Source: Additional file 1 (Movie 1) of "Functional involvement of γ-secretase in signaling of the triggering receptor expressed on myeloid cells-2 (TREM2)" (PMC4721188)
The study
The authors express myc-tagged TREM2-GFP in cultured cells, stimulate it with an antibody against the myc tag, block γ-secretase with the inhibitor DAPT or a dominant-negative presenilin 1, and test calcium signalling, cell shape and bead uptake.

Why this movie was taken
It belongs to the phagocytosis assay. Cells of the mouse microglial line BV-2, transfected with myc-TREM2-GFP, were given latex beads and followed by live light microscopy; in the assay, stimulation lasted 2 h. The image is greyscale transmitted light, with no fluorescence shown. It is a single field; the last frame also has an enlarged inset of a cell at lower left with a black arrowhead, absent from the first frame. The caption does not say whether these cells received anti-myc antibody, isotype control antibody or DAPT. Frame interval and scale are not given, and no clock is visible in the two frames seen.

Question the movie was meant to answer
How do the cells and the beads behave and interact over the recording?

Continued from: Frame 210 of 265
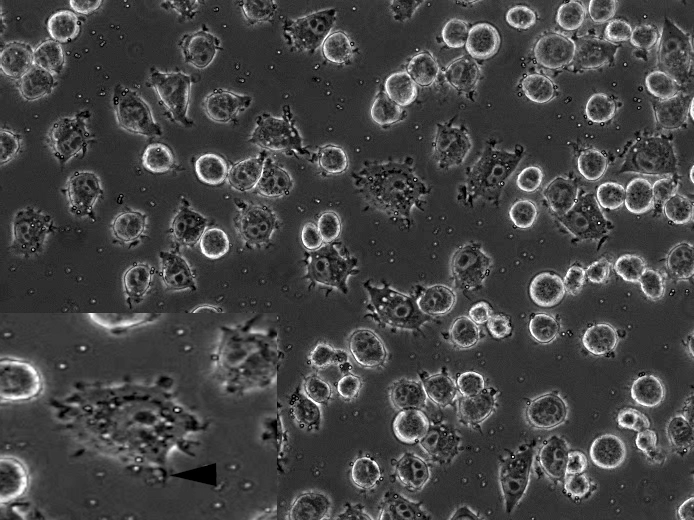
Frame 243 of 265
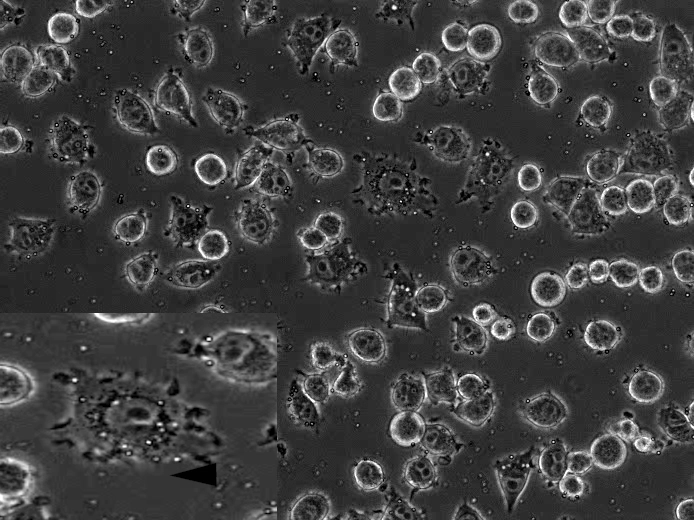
The magnified microglial cell appears to take in the second marked bead together with its free neighbour, the best evidence so far for engulfment. Dark folds gather around both beads until about frame 215. The marked bead can then be followed, with one ambiguous step, as a sharp grain that crosses the margin and lies below the nucleus by about 221, with its companion beside it. Probably actin wraps membrane around the beads, and actin-myosin tension and inward flow draw them in. Closure of a phagosome remains inferred, because the beads could still ride on the cell's upper surface.

Capture does not halt probing. A further bead reaches the shrinking process at about 223 and stays at the lower margin. New ruffles then fill the concave right side, and one folds around another settled bead from about 232 and draws it to the lower margin by 241. Bright grains now gather below and right of the nucleus, consistent with inward transport of cargo, including beads.

Its upper-right neighbour extends a ruffled process flanked by beads. In the touching pair, the right-hand cell elongates, yet beads still lie between them. The lower-right daughters shrink into lobed, bright shapes, more like blebbing than spreading.

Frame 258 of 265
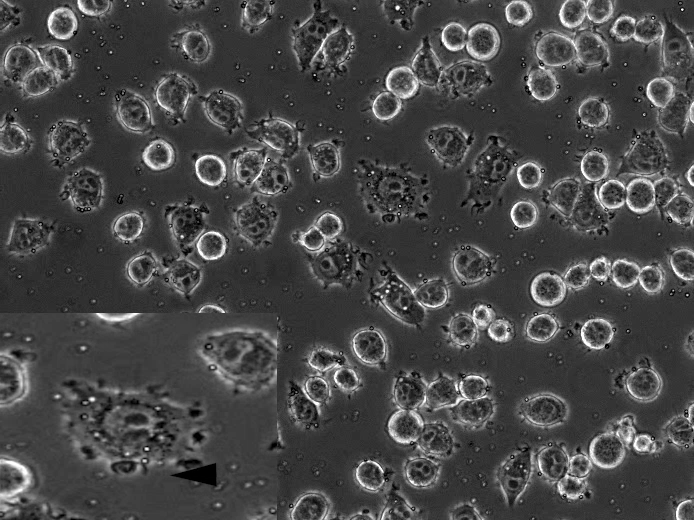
The magnified microglial cell alternates between membrane folding and tension-shaped edges, and this time it loses a bead. One of the beads held at its lower margin slips outside from about frame 247, shifts toward the lower-right corner despite active ruffles there, and rests on the substrate by 258. Binding at the margin is therefore reversible until a bead is fully enclosed. Meanwhile the right-hand ruffles subside as the upper and right margins draw into concave edges between corner points, probably held by adhesions under myosin tension. By the end the cell rounds out again, with dark knobs on the right and a ring-shaped fold at its lower margin. This fold could be a macropinocytic or phagocytic cup, but its closure is not seen.

Its upper-right neighbour curls its process and pulls it back to a smooth edge. A bead, probably the same one throughout, rides outward on the process and returns with it, yet two beads remain at the margin. Attachment and retraction therefore do not ensure engulfment.

In the touching pair, the elongated cell shortens and becomes angular, with beads still between them. A round cell in the upper-middle chain flattens to a point, again showing reversible spreading.

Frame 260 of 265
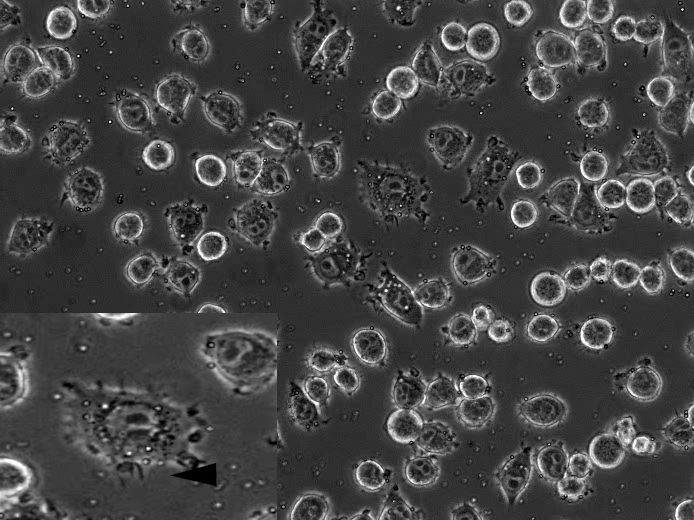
The magnified microglial cell undoes the ring-shaped fold at its lower margin. The ring holds for one frame interval, then opens into short, curved, finger-like projections with no bead or vesicle seen moving inward from it. This weakens the suggestion that the fold was a phagocytic or macropinocytic cup about to close. More likely it was a curled ruffle whose actin support came apart before its rim could seal. In macrophages too, ruffles that roll over a particle are highly dynamic and prone to retract (PMC7948798).

The same turnover runs along its right side, where the dark knobs shrink or hollow, and fine spikes become clearer on the upper margin. One bright grain appears just outside the right edge; a faint ring near the same place two frames earlier suggests a bead drifting in above the substrate rather than one uncovered by the ruffle. The grains around the nucleus stay almost still, so cargo pauses even while the edge is active.

Its upper-right neighbour keeps two beads at its margin. Between the touching pair, a dark ruffle forms beside the lodged beads, without visible uptake.

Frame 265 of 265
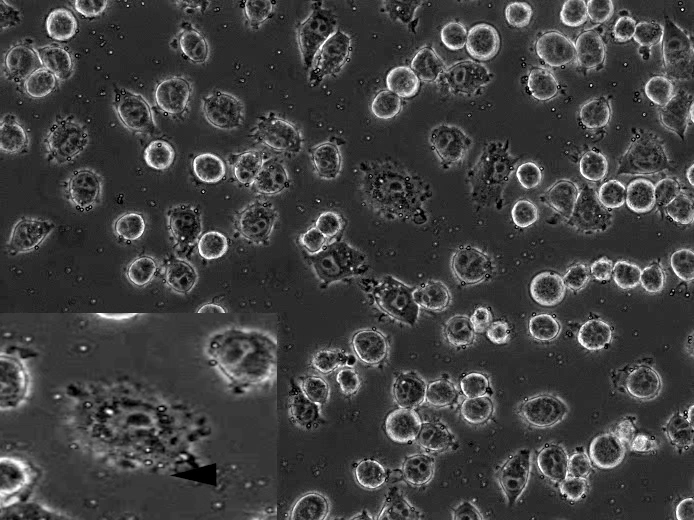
The magnified microglial cell ends the recording still probing, and a nearby bead passes along its edge without being taken. The bead that appeared outside the right edge moves stepwise down that margin over about four frame intervals, while nearby settled beads and the nucleus stay put. It blurs to a ring in two of those frames, so it is probably drifting or loosely tethered above the substrate rather than towed steadily by cortical flow. The arrowhead hides its end in the inset, but in the main field it is still outside the cell at frame 264, and a dimmer spot a little farther out at 265 is probably the same bead moving away.

Beside it, the lower-right corner builds a rounded fold with bright vesicles at its base. This is probably a macropinocytic cup, since no bead was seen entering it, and its closure is not seen. The finger-like remnants of the ring fold collapse within about two frame intervals. The upper-right neighbour keeps its two beads without ingesting them. At upper left, a cell draws out between opposite points, while the tapered cell broadens and keeps ruffling at its left end. Many beads remain free, so probing far outnumbers visible uptake to the end.

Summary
BV-2 microglia take up particles by continually rebuilding an actin-rich edge. In microglia generally, TREM2 with DAP12 can promote this through Syk, but this movie does not show that signalling. Times are frame numbers, because the interval is unknown.

From frame 1 to 59, most cells ruffled and probed in place, and some switched between spread and rounded states. The large central cell, later magnified, already caught a bead at about 14–16, which lay inside its outline by about 35. Polarity was usually brief, although the tapered cell kept one process until between 59 and 92. One round cell divided at about 56–67. Another began to lengthen at about 144, was furrowing by 154 and separated soon after 156.

The magnified cell touched a free bead at about 170 and drew it toward its body by 202. It approached a second bead from 203 to 207, built folds around it and a neighbour by 210, and had probably taken both in by about 221. It drew in another settled bead at about 232–241, then lost one from its margin at 247–258. Several cells also made bright vesicles at ruffles, and some merged, as macropinosomes do. Probing continued to 265, with many beads still free. Adhesion and actin-myosin tension probably shaped these movements.

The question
The movie answers partly. Cells mostly wait for settled beads to come within reach of their ruffles, and contact has several outcomes. The magnified cell probably engulfed the second marked bead and its neighbour, whose paths can be followed across the margin with one ambiguous step (210–221). The first marked bead was retrieved, but its final place is unclear. Other beads stayed lodged between touching cells or at margins, one rode a process out and back (243–258), and one was swept along another cell's edge and released (166–188). A last bead at 260–265 passed the magnified cell and was still outside at 264. Phagosome closure was never resolved, because a bead on the upper surface would look similar. Free beads did not run out: detected beads on open substrate rose from about 140 to 200, partly because more substrate was exposed. With treatment and transfection unknown, and no comparison field, the movie cannot show any effect of TREM2 or γ-secretase.

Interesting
1. Bead attachment is often reversible, while one broadly spread cell gave the best captures. Spreading or receptor level might set the engulfment threshold. Confidence is low, because the inset favours that cell. Bright inclusions that merge (far-left cell, 146–149; a cell near the magnified one, about 162) are probably macropinosomes, so counting bright grains would overestimate uptake. Score uptake against TREM2-GFP level and spread area, using fluorescent beads with outside-only labelling and a separate fluid-phase dye.

2. Division is often not followed by spreading. The lower-right daughters roughen after about 140 and are small, lobed and bright by 265, the central daughters are still mostly round, and the large sphere beside the first pair stays undivided from 1 to 265. This could mean blebbing or death after division, mitotic delay, slow re-adhesion or imaging stress. The shapes are clear but their cause is not. Label chromatin and a death marker, and vary light dose.

3. Ruffling may decline. Outside the inset area, very dark pixels, which include ruffles, fall from about 2.3% to 1.7% of the field, while bright halos stay near 8.5%, so a general shift to rounding is not supported. Bead loading, changing adhesion or culture stress could reduce ruffling. Confidence is low to moderate, because dark granules and focus also contribute. Measure cell area and ruffling with and without beads, light and anti-myc stimulation.

